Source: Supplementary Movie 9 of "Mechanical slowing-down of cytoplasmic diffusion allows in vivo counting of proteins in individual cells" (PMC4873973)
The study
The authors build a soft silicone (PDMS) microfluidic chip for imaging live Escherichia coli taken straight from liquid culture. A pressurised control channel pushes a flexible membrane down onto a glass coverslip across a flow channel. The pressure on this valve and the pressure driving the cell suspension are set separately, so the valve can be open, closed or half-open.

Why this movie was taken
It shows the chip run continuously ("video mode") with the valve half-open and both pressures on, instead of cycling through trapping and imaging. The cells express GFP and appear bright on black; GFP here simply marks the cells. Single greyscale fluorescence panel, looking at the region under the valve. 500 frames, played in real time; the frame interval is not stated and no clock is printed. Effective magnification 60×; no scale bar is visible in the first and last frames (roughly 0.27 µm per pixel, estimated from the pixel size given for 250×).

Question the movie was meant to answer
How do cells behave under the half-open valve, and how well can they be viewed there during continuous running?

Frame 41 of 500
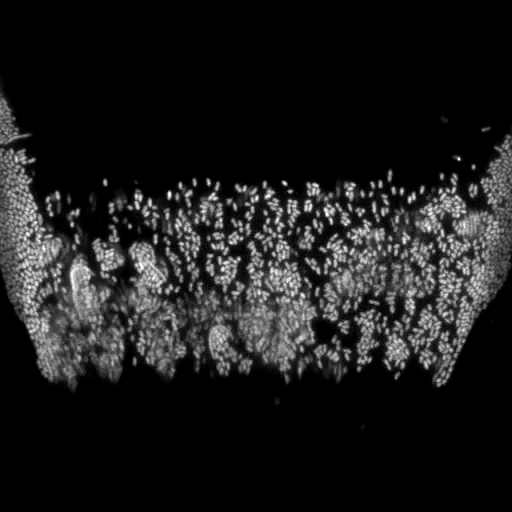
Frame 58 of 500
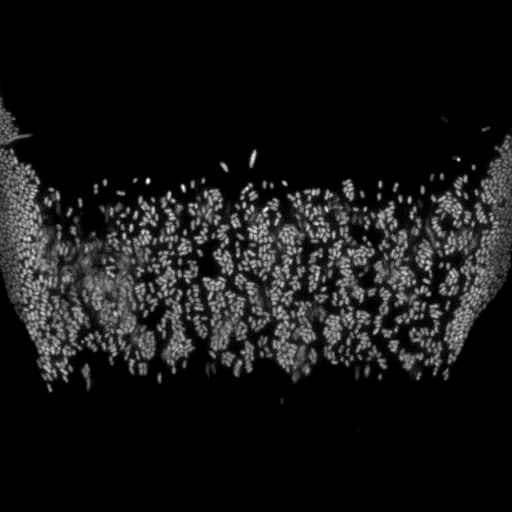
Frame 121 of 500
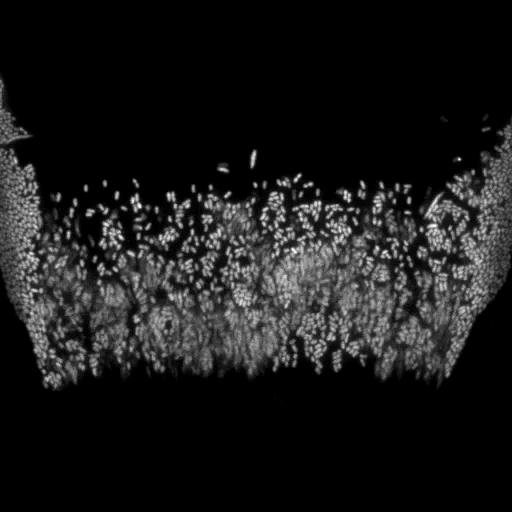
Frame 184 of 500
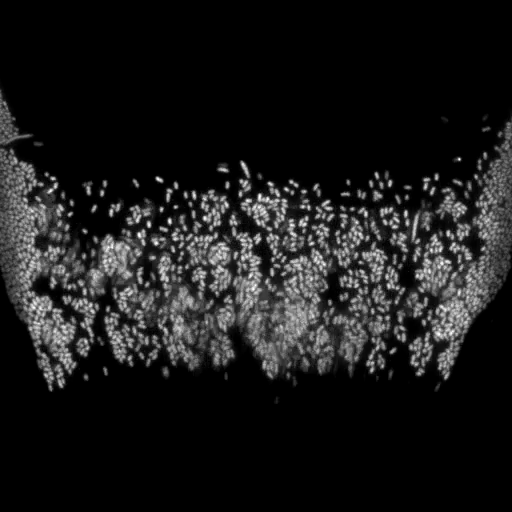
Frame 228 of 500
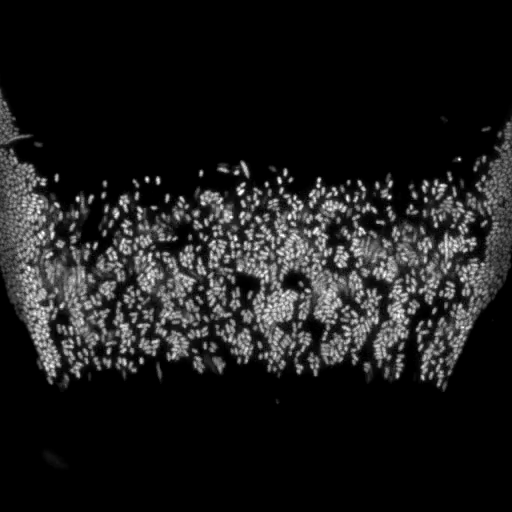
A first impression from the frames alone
Filamentous cells fold into upstream-pointing arches that cap compact rafts. Seen: different filaments bend over tightly packed short rods with the bend upstream (41, 43, 357, 371, 457, 479, 485, 500). Capped rafts move slowly or nearly stall while nearby short rods are replaced. At 357 and 371 the rods beneath the cap lie side by side, largely along the flow, in a block that tapers downstream by 371. Inference: a long flexible cell spans fast and slow regions, is draped around the slow raft by drag, and then shields and bundles it. Rare filaments could therefore set clog structure out of proportion to their number. The background does not mention this.

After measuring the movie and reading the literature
Rare long bacteria often cap packs of short ones
In one movie of bacteria creeping through a squeezed gap, all four over-long cells that settled across the flow had a pack of short cells just behind them, and in the two that were measured while turning, the packing was denser when the long cell lay across the flow than along it.

The decisive test, adding known numbers of filaments and comparing with a filament-free run, cannot be done here. What follows is association in one movie with four capping filaments.

Short E. coli creep down through a gap about one cell high. Four of four over-long cells that settled across the flow had a compact pack of short cells just behind them. Three bend clearly upstream; the one at frames 353-374 is nearly a straight bar.

Two filaments turn, which gives a comparison within one cell. As the first swings from along the flow to across it, density behind it rises from 0.60 to 0.88 and pattern persistence from 0.47 to 0.79. For the second, density goes 0.70 to 0.87 and persistence 0.59 to 0.81. Another, along the flow for 226 measured frames, matches its controls (0.62 against 0.61). Shift tests give p of 0.015 and 0.025 for density in the turning two, but 0.125 for persistence in the second; none survives correction for eight tests. A further tilted filament shows no persistence effect (p 0.85).

Do capped packs last? Nine of 15 raft-only boxes kept their pattern for nine frames or more: 2 of 7, 3 of 4 and 4 of 4 in three filaments. None of 257 equally dense filament-free windows did, yet only one of those was at the height of the third filament. Same-frame controls include long-lived packs, one of 47 frames, and looser settings give others. At the inlet edge the cells upstream of the cap were even steadier (0.97) than those behind it (0.81). So caps are neither necessary nor shown to hold the longest-lived packs. Movie 1 shows stacks without any filament.

Did the filament come first? In two of four, yes: a hook is empty and then fills, and an inlet site goes from 0.14 to 0.86 within four frames as the filament arrives. In one it is suggestive, and in one the site was already dense. One pack outlived its cap by about ten frames. Rods under caps are not specially aligned with the flow (0.09 against 0.19).

I infer a slow barrier with a sheltered lee, at about 60%; wrapping of an existing pack is the main rival. Reduced flow, membrane clamping and bending by drag are untested. The passages read mention clumping at high density but not filaments, and Fig 4a shows no clear example; Figs 1-3 were not opened. Flow bending of E. coli filaments is known. What may be new is short cells packing behind a long one according to its orientation.

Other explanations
1. Raft first: a filament is swept onto a stalled pack and wraps it (28% as main cause). For: F4 site already dense; many cells around F1 early. Against: F2 empty hook; F5 sudden pack at a usually sparse edge.
2. Site effect: surface relief, pinned debris or the inlet edge slow both (7%). For: fixed arcs and pinned spots in the mean image; high upstream persistence at F5 (0.97). Against: F1 and F4 caps drift tens of pixels, and same-site filament-free windows rarely persist.
3. Tracking artefact from the bright filament (3%). Against: raft-only boxes keep the result in F4 and F5. It does inflate the 36- and 32-frame records.
4. Whole-valve slow phases (2%). Against: same-frame controls.

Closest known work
Nearest opened: PMC3879274 (passages): flow bends filamentous E. coli anchored in growth channels. Same: drag bends a filament. Different: no packs, no free filament in a squeezed gap.
PMC4980593 (passages): particle arches upstream and bacterial streamers downstream of bottlenecks; mixing changes clogging. Different: cell length is not the variable.
PMC6274349 (abstract and keyword passages): adherent E. coli filaments hold position in shear flow; nothing returned on sheltering others.
PMC4873973 (source, passages): clumps at high density, no filaments.
PMC6394751 and PMC7720111 (not opened, abstract or opening only): confined anisotropic particles; choking of a soft gap.
Left as new: short cells packing behind a long cell according to its orientation. Nine searches of titles and abstracts found none; fibre-suspension physics may lie outside this index.

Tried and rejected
The first ridge/skeleton detector merged whole rafts; replaced by line opening. Automatic tracking of F1 failed, so it was seeded by hand. The F2 lee box fell below the outlet (0.34 density, 0.30 persistence), so F2 rests on viewed frames only. Along-flow order under caps: not found. F6 persistence: no tilt effect. The claim that caps hold the most lasting packs was dropped: one same-frame control reached 47 frames (not viewed, possibly a pinned clump) and looser settings give uncapped packs of up to 30 frames. Clog structure and screening bias were not tested.

